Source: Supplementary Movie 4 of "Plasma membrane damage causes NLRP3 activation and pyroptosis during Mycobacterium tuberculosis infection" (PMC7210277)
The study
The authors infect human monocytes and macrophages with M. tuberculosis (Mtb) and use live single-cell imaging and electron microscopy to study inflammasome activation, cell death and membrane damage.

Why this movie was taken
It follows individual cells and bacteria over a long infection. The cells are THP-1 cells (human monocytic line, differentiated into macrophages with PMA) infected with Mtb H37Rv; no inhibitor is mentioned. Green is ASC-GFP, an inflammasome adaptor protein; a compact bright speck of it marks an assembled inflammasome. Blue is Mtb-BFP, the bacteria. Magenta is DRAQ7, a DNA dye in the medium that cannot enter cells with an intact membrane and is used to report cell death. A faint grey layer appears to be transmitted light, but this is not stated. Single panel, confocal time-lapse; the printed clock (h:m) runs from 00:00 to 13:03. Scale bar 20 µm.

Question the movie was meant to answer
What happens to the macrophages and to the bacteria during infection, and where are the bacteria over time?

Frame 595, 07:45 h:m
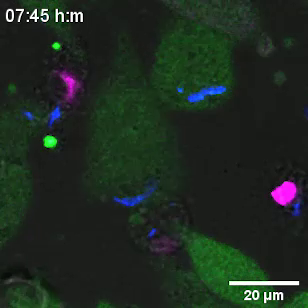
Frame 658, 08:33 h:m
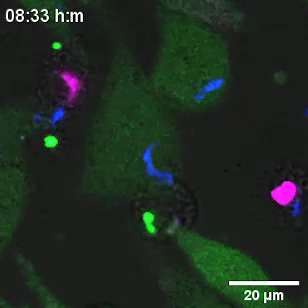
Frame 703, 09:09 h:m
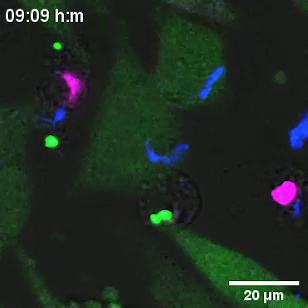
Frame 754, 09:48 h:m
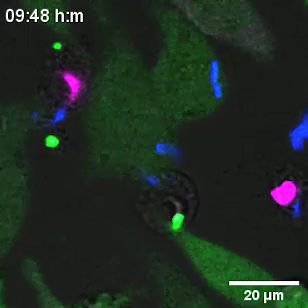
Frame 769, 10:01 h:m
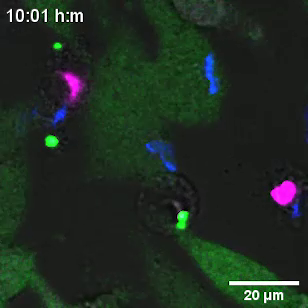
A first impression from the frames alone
A cord passes from a pyroptotic corpse to a new host, which dies still carrying it. Seen: the living macrophage overlaps the cord by 07:45, pulls and reorients it, parts from the corpse with both pieces by 11:02, and drains ASC while admitting DRAQ7 from about 11:11. The pieces stay with its remnant to 13:03. Established: uptake of dead infected cells can spread Mtb and kill new hosts. Inference: the same bacteria outlasted two hosts in one field. That the cord caused the second death is not shown, since this cell may have held other bacteria out of plane.

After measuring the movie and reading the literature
TB cord moves from corpse to second macrophage
In one case, a clump of tuberculosis bacteria lying against a dead macrophage is taken over by the neighbouring macrophage, which dies about three and a half hours later still holding it; the source paper took this movie to show exactly that and reports it.

What cannot be tested comes first: with one plane, no membrane marker and no matched or mutant controls, this movie cannot prove that the second cell internalised the cord or that the cord killed it. It holds 1 transfer, followed by 1 death.

The observation is confirmed. The first macrophage makes specks, empties and admits DRAQ7 by frame 29, leaving a curved cord along its corpse. No living cell surrounds the cord at frames 201 or 401; 68% of its surroundings carry diffuse ASC-GFP at 601 and all at 651. The neighbour thus takes it over at about 07:10-08:30, bends it, splits it near 09:40 and draws both pieces away by about 11:00. The cord's track is unbroken, though weak at some blurred steps. A speck appears at 11:10, cell ASC is mostly gone by 11:20, and DRAQ7 enters from about 11:18. The reader missed the speck and put dye entry a few minutes early. Both pieces remain to 13:03.

The interpretation is partly supported. No other bacteria appeared in the searched part of the second host in 254 of 254 sampled frames, while the same test found one small bacillus in the corpse in 101 of 101. The delay fits a published median of 3.2 hours. Against causation, the upper-right cell carried a similar load throughout and was still alive at the end; 4 of 5 well-framed bacteria-bearing cells died. I put causation at 65%. 'Outlasted' should not be read as alive: blue area barely changes.

The manner of death is less tidy than in the first host. The speck is about a tenth as bright in total, lies 4-5 um outside the green outline, follows a fall in ASC the neighbour does not share, and the cell drains more slowly. But the cell covered that spot about 20 minutes earlier, the first host also made a speck at its margin, and the order speck, ASC loss, dye is pyroptotic; Movie 2 necrosis blebs and keeps green. Pyroptosis: 70%.

The source paper reports this very event in its text and Fig. 2g, which marks this cord, host and speck; Supplementary Fig. 1 adds only population counts. Serial killing after uptake of infected corpses was shown with many cells in 2017, and contact killing by cords is also in print. Three other movies could not test repetition. Real, intended and already published, so it scores low.

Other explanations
1. Cord only lay under or over the second cell. For: single plane, no membrane marker; one end often touches the cell edge and corpse through frame 785. Against: the cell bends, splits and carries it about 15 px or more away from the corpse. 20%; contact alone could still injure the membrane, as the paper argues.
2. Death had another cause (hidden bacteria or background). For: MOI 20, no z-stack; a neighbour with a similar load lived to the end. Against: 0 of 254 frames with other bacteria in the searched body, control 101 of 101; uninfected deaths are few and mostly apoptotic, and this cell did not bleb. 35%.
3. Non-pyroptotic necrosis, the speck incidental or from elsewhere. For: speck place and size, early ASC slide, slow drain like the right-hand cell that died with no in-plane speck (~14 min). Against: speck appears abruptly just before lysis where the cell lay about 20 min earlier; the first host also made a speck about 1 um outside its earlier outline; Movie 2 necrosis blebs and keeps green for hours. 30%.
4. Splice, drift or bleaching. Against: no repeats or splice, neighbour green steady. Under 3%.

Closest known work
PMC7210277 (source, opened, passages and figures): same movie, cord, cell and conclusion. PMC5319838 (eLife 2017, opened, passages): nearest other result; live imaging of human macrophages, 89% of cells internalising dead infected cells died, median 3.2 h after uptake, with chains (Video 7); differs in primary cells, no ASC reporter, many-cell statistics. PMC10642369 (Cell 2023, opened, passages): extracellular cords cause contact-dependent macrophage death in lung-on-chip; no transfer from a pyroptotic corpse in what I read. PMC8674758, PMC3257557, PMC8557205 seen in search only. Left as new: nothing in the finding itself; only the caution about the second cell's speck and early ASC slide.

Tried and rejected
Splice or repeated frames: none. Bleaching or display change as cause of the ASC fall: neighbour steady. A different clump replacing the cord: linkage unbroken though weak at some steps, and the split watched. Other in-plane bacteria in the second host: none in the searched body, control positive. Bacterial growth: blue area roughly unchanged within focus scatter, so viability is not shown. Corpse speck vanishing ~06:06 and returning ~07:49: dims and brightens at about the same site, read as focus or tilt, not as a speck passed on.

